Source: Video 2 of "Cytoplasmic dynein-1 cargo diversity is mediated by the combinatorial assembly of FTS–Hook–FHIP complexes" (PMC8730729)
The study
Dynein carries cargo along microtubules towards their minus ends and is linked to cargo by adaptor proteins. One adaptor complex contains FTS, a Hook protein and a FHIP protein. Human cells have three Hooks and four FHIPs, and the authors ask what the different versions do.

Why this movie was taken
It compares two FHIP proteins in living human U2OS cells. Left panel: FHIP1B knockout cells given back FHIP1B tagged with TagRFP-T (magenta). Right panel: FHIP2A knockout cells given back FHIP2A with the same tag (magenta). Both also express mEmerald-tubulin, which labels microtubules (green). Spinning-disk confocal; per the methods, single-plane images. The two colours were taken one after the other, so a fast object may look slightly displaced between them. The printed clock runs from 0 to 59 s, with about 60 distinct images (roughly 1 s apart). Scale bars 5 µm.

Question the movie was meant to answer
What does the material labelled by each FHIP protein look like, and how does it behave over time relative to the microtubules?

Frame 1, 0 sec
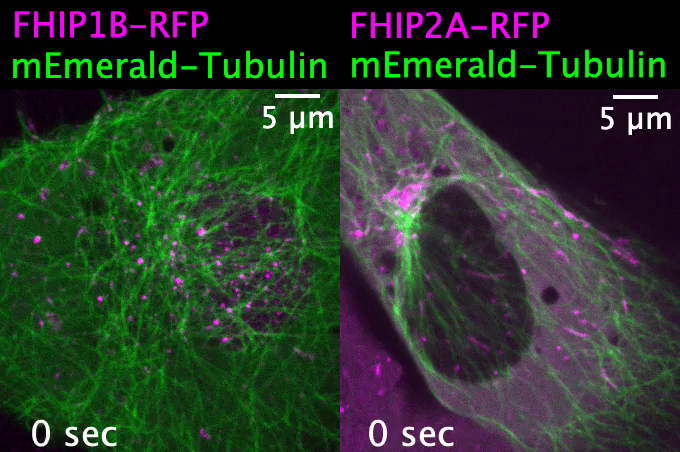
Dynein walks toward microtubule minus ends, which in cells like these mostly gather near the nucleus. It becomes an efficient long-range motor when an adaptor joins it to dynactin. In the FTS–Hook–FHIP complex, Hook contacts the motor, while FHIP is thought to help choose the membrane; earlier work ties this complex, including FHIP1B, to early endosomes. Each knockout cell here carries back one tagged FHIP, so the movie can show whether the two proteins mark different cargo and whether that cargo runs along tubulin-labelled tracks.

At the start, FHIP1B sits mainly on compact, roundish puncta, scattered through the cytoplasm and dense around and across the nuclear region, many lying on or beside microtubules. This fits small vesicles such as endosomes, although no endosome marker is present. FHIP2A also labels puncta, but in addition thin, slightly curved tubules up to a few micrometres long and a bright cluster beside the nucleus, where microtubules converge, probably near the centrosome and Golgi. Its haze through the cytoplasm, largely excluded from the nucleus, suggests a sizeable pool not bound to resolvable membranes, perhaps partly from expression level. The two proteins therefore already appear to mark different membranes; a single frame cannot show which are moving, or in which direction.

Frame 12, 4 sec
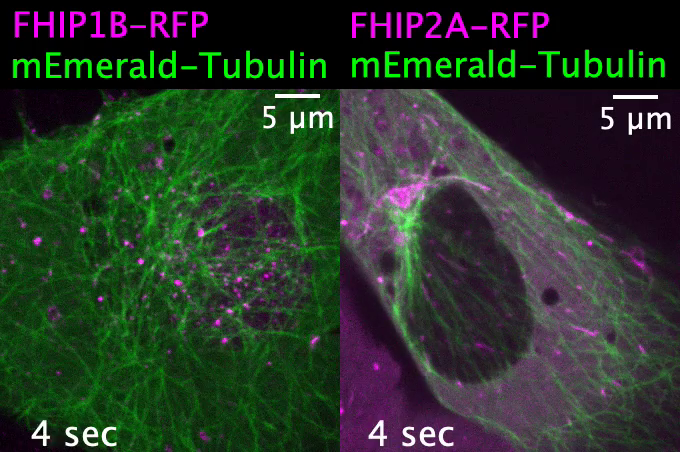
FHIP2A-positive membranes are being rapidly remodelled along the microtubule array. Two labelled segments lie on the microtubules that arch over the nucleus; by 3–4 s they have become one continuous, curved tubule about 5 µm long. Its near end creeps toward the perinuclear cluster but is still about 1 µm short of it at 4 s, so this is not membrane being drawn out of the cluster. Motors could be pulling one membrane into line, or two carriers could have met end to end; a single tilted tubule settling into the focal plane would look similar. The creep toward the cluster fits dynein, but FHIP2A's presence alone does not say which motor is active. Other tubules, including those above or below the nucleus, bend and shift while staying thin, so they are flexible carriers, not fixed filaments.

FHIP1B membranes remain mostly compact. Many bright puncta barely move, probably paused or tethered, while others relocate; one elongated structure beside the nuclear region moves one to two micrometres and becomes brighter and more compact. The microtubule network changes little, so cargo movement, not sliding of the whole array, explains these rearrangements.

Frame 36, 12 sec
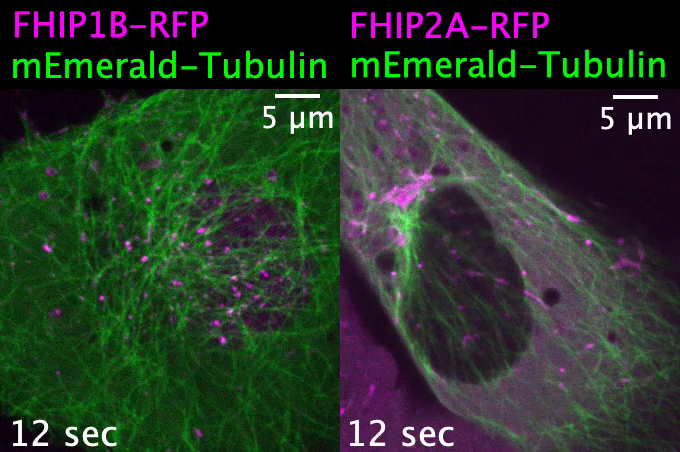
FHIP2A tubules are hauled inward as whole carriers and then stop. One tubule a few micrometres long, in the cytoplasm beside the nucleus, holds its place at first and then slides lengthwise toward the nucleus, covering roughly 6 µm, nearly all of it between about 5 and 9 s, before staying near the nuclear rim to 12 s. Moving at more than 1 µm/s along one path, it is motor-driven, not diffusing. It heads towards the side where microtubules converge, so dynein is the likely motor, though individual track polarity is not marked. The halt could be a pause at a track crossing or tethering.

The arched tubule over the nucleus travels the same way: its far end pulls in by about 2 µm between 5 and 6 s, its near end meets the perinuclear cluster by about 7 s, and the two stay joined until about 10 s. The tubule then thins and fades by 12 s while the cluster's tip brightens at the joint. Delivery of membrane into the cluster explains this best, although some of the tubule may have left the focal plane and fusion is not resolved. Near the cell margin, FHIP2A membranes bend and look branched or overlapping.

Many FHIP1B puncta hold position; the elongated structure beside the nuclear region shifts and fades from this plane by 8–9 s.

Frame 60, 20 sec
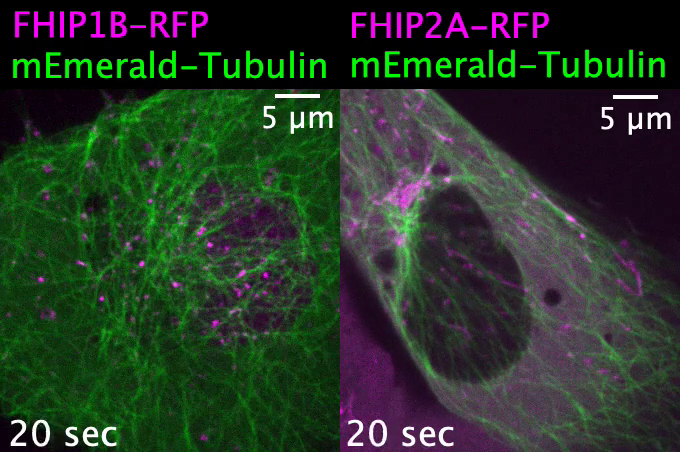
FHIP2A carriers stop and restart, and motors seem to pull some of them straight. The tubule that halted at the nuclear rim jitters there until about 17 s. At 18 s it straddles the rim as a longer, thinner and fainter tubule, and by 20 s it lies just inside, over or under the nucleus, pointing towards the perinuclear cluster. This is probably the same carrier resuming its inward run and being stretched, so the halt was a pause; it also lines up with segments already there, and part of it may have left focus. Near the cell margin, the branched or overlapping membranes lengthen into one angled tubule by about 16 s, then fold into a hook roughly 7–9 µm long by 20 s. Motors pulling on the membrane or separation of crossed carriers could explain this; fission is not resolved. The cluster itself persists.

FHIP1B cargo also moves intermittently but stays compact: one punctum far from the nucleus advances roughly 4 µm inward, mostly between 12 and 16 s and fastest at about 2 µm/s, then slows, while several others barely shift. That favours individual motor engagement over bulk cytoplasmic flow.

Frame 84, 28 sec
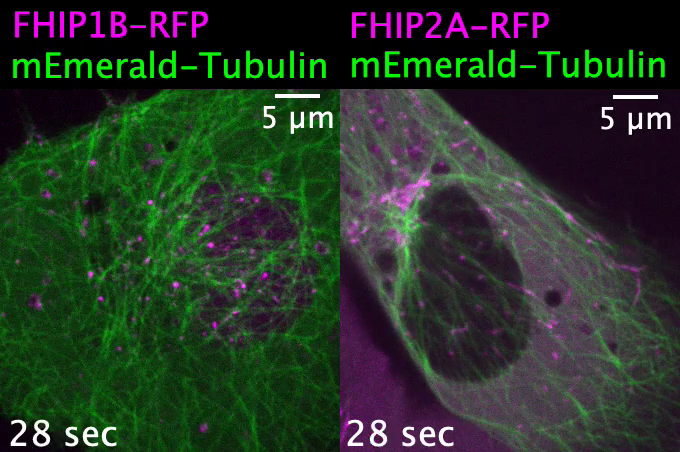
FHIP2A membrane is steadily drawn out along the cell edge while other carriers are held or turned back. A long tubule already lying on the edge microtubules beyond the nucleus extends its tip outward by about 3 µm from 20 to 28 s, roughly 0.4 µm/s, while its bright thicker part stays put. Kinesin pulling the tip toward plus ends would explain this; a growing microtubule carrying the tip, or labelled protein filling a tubule already there, could look alike. The thin tubule over or under the nucleus, by contrast, barely moves with its outer end at the nuclear rim through 26 s, then projects roughly 1 µm beyond it by 28 s, as if the motor balance on it were changing. Near the margin, the hook opens into a sharply angled, partly branched shape, and another short tubule across the nucleus bends almost in place from 24 to 28 s, as expected if it is anchored at some points and free at others.

FHIP1B cargo stays compact, and many puncta are nearly stationary. One larger, faintly ring-like structure far from the nucleus drifts about 2 µm outward, mostly by 24 s; it may be a bigger endosome with FHIP1B on its surface. Kinesin or passive motion could drive this.

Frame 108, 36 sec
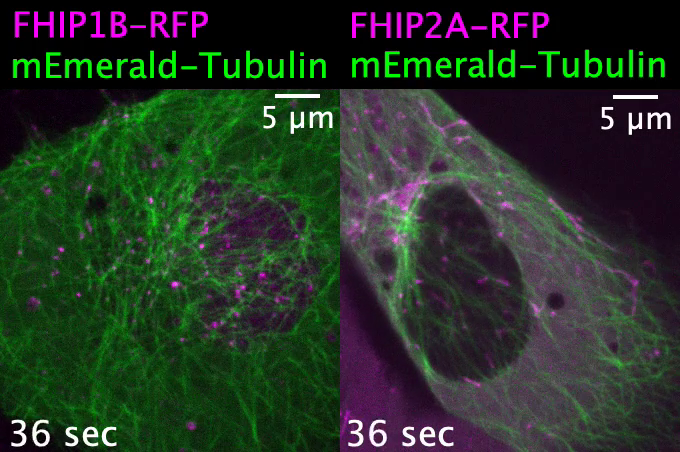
FHIP2A carriers also move outward, so this protein's presence does not commit a membrane to dynein-driven inward travel. The tubule held at the nuclear rim slides out of the nuclear region, clearing it by 30–32 s, parallel to nearby microtubules; it turns thicker and brighter as it does so, then becomes shorter and kinked beside the rim by 34–36 s. Kinesin is a likely motor, perhaps opposed by dynein; release of the inner end and recoil, or return to full focus, could also thicken it. The tubule on the edge microtubules extends another micrometre by 30 s, then stops at roughly 10 µm. The short tubule across the nucleus probably swings from crosswise to nearly lengthwise by 32 s, as if a free end had engaged another track. Near the margin, the angled, branched tubule persists but extends and straightens in part, while other long tubules become visible beyond the cluster by 36 s, arriving or entering focus.

FHIP1B cargo stays compact but is not only inward-bound: a large punctum far from the nucleus sends a thin projection outward at 31–32 s, then moves about 2–3 µm outward by 36 s, while a smaller one runs inward toward it at about 2 µm/s. Hook3, a partner of FHIP1B, can bind the kinesin KIF1C as well as dynein (PMC11996680), which could allow both directions. Several other puncta hold position.

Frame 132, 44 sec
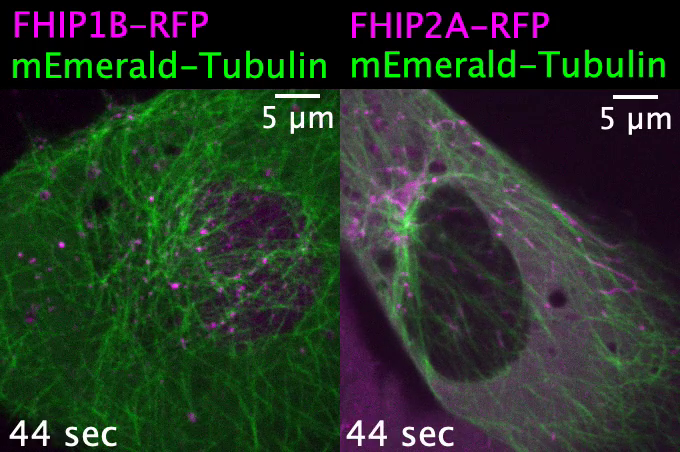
FHIP2A cargo now makes a clear run toward the microtubule focus. A bright punctum follows the microtubule bundle arching over the nucleus, covering about 6 µm between 37 and 44 s in uneven steps: about 1.2 µm/s at first, less than half that around 40–42 s, then fast again. A radial microtubule focus, probably the centrosome, stands out sharply beside the nucleus, so this direction is most likely minus-end-directed and fits dynein. The carrier's compact shape shows that FHIP2A is not confined to tubules, though a short tubule seen end-on could look similar.

Elsewhere, tubules keep changing shape. Beyond the cluster, branched membranes straighten into a tubule about 4 µm long, then curl by 44 s, as if tension from opposed or intermittent motors were lost. On the far flank of the nucleus, the angled tubule becomes a long hook following peripheral microtubules, while the tubule on the edge microtubules scarcely lengthens. The kinked tubule at the rim is no longer visible, through transport or loss of focus.

FHIP1B puncta stay compact; several still hold position, including the large one that had moved outward, consistent with tethering or inactive motors.

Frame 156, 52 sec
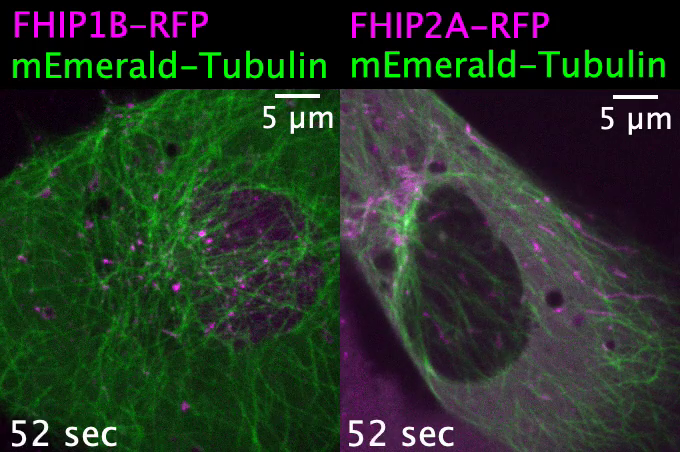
FHIP2A carriers move both ways along the same array. The punctum following the arched bundle reaches the perinuclear cluster by about 46 s and can no longer be told apart from it, so this minus-end-directed run probably delivered or docked its cargo there. On the opposite flank of the nucleus, two neighbouring carriers move outward from 48 to 52 s, each by roughly 2–3 µm and parallel to nearby microtubules, which fits kinesin. One begins as a tubule about 3 µm long, or two segments end to end, and becomes brighter and more compact, by recoil or joining, although tilting out of the plane could do the same. The long tubule on the edge microtubules resumes its outward extension, by about 2 µm. The curled membrane beyond the cluster fades, while a neighbouring membrane draws out along the edge microtubules. The hook beyond the nucleus opens into straighter segments by 47 s; fission or separation of overlapping tubules could explain that.

One FHIP1B punctum, probably the one that moved outward earlier, now runs about 5 µm back toward the nuclear region, mostly after 46 s, staying compact throughout, as expected for dynein-driven endosome transport. A bright neighbour nearer the nucleus barely moves, so motor activity is controlled cargo by cargo.

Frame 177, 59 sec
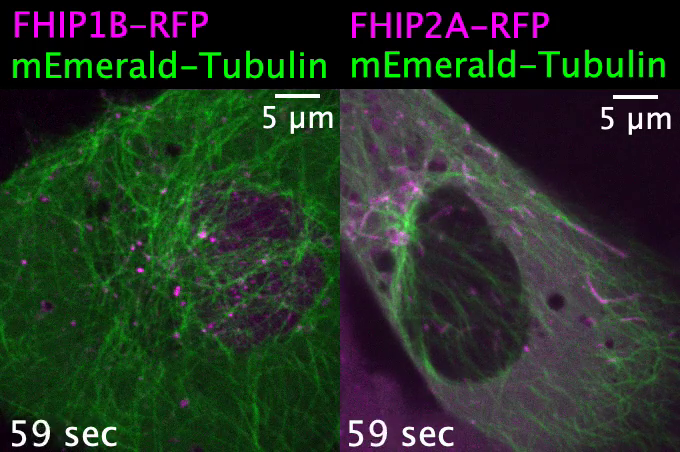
FHIP2A carriers switch, snag and lengthen along the peripheral microtubules on the far flank of the nucleus. Of the two outward-moving carriers, one keeps going until about 56 s, then nearly stops, and by 59 s it is longer and brighter and meets another tubule at a sharp angle. Kinesin pulling outward and then a snag or switch at a track crossing would explain this; two tubules overlapping without fusing could look the same. The other probably reverses at 53 s, moving about 2 µm inward and then parking as a bright punctum, as if dynein had taken over. Nearby, the tubule on the edge microtubules is still there, roughly 9 µm long. Around the microtubule focus, the once compact cluster is now short curved tubules and puncta, the end of a thinning that has gone on for much of the minute.

The FHIP1B punctum that was running inward covers another 4 µm or so toward the nuclear region by about 56 s, then stops, nearly 10 µm from where it set out at 46 s, while the bright pair by the nucleus stays put. Over the minute, both proteins mark stop-and-go microtubule cargo moving both ways, but FHIP1B's remains mostly compact while FHIP2A's is often tubular. Different membrane identities are likely, but unproven without organelle markers in these cells.

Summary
Dynein, activated by adaptors such as FTS–Hook–FHIP, carries membranes toward microtubule minus ends, while kinesins can pull the same membranes outward. At 0 s FHIP1B marks mainly compact puncta, whereas FHIP2A marks puncta, thin tubules, a perinuclear cluster and a diffuse cytoplasmic pool. FHIP2A tubules move, pause and bend: one on the arch over the nucleus reaches the cluster by 7 s and seems to be taken up there, and another runs about 6 µm to the nuclear rim by 9 s, goes further in after 17 s and comes back out by 30–32 s. From 18 to 30 s a tubule on the edge microtubules extends outward by about 5 µm. Between 37 and 46 s a FHIP2A punctum travels along arched microtubules to the cluster beside the radial focus, probably by dynein; two carriers move outward from 48 to 52 s, probably by kinesin, and one then seems to reverse. Many FHIP1B puncta barely move, but one large punctum far from the nucleus goes in (12–16 s), probably out (33–36 s) and in again, by almost 10 µm (46–56 s). The microtubule array stays broadly stable, so individual cargoes are moving along it.

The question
The movie answers the question well for appearance and movement in these two cells. FHIP1B labels mostly compact puncta, with a few elongated or ring-like structures, whereas FHIP2A labels puncta and flexible tubules from a few to about 10 µm long (compare 0, 30, 41 and 59 s). Both sit on or beside microtubules more often than nearby positions do, and both show stop-and-go movement in both directions, best seen in the FHIP2A punctum at 37–46 s, the FHIP2A outward carriers at 48–52 s and the FHIP1B run at 46–56 s. A companion movie of the study shows the same difference in shape in another pair of cells, and others show FHIP1B with Rab5B puncta and FHIP2A on Rab1A tubules. This movie itself has no organelle markers and cannot show whether movement requires these FHIPs or dynein.

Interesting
FHIP2A tubules stretch, straighten, kink and curl. The rim tubule is short and thick at 17 s, long and thin at 18–26 s, and short and thick again by 30 s, as if opposing motors pulled it and one then let go; a change of focus could contribute. In ER-to-Golgi transport, dynein and kinesin are both reported to govern carrier movement and shape (PMC4021352). Imaging dynein and kinesin on single tubules, with acute inhibition of each, would test this.

The FHIP2A cluster is compact at 12 s but thins gradually into curved tubules and puncta by 59 s. It could be a sorting site exchanging carriers, perhaps between ER and Golgi. The microtubules there stay equally sharp, which argues against a large focus drift, and bleaching explains only part of the loss; a cluster moving slightly out of the plane is still possible. Fast volumetric imaging with ERGIC-53, Rab1 and Golgi markers, plus photoactivation of the cluster, would help.

Individual FHIP cargoes change direction. An FHIP1B punctum reverses within a minute, probably without changing shape much; I am fairly sure of the final inward run, less sure that the earlier legs belong to the same punctum. Hook3 can bind the kinesin KIF1C as well as dynein (PMC11996680), so one adaptor complex might serve both directions. Following single endosomes in cells lacking KIF1C would test this.

Some larger FHIP1B structures look faintly ring-like, and one drifts about 2 µm outward by 24 s. FHIP1B may coat the surface of enlarged endosomes; super-resolution imaging with Rab5, EEA1 and internalised dextran, at endogenous FHIP1B levels, would check this and exclude overexpression.

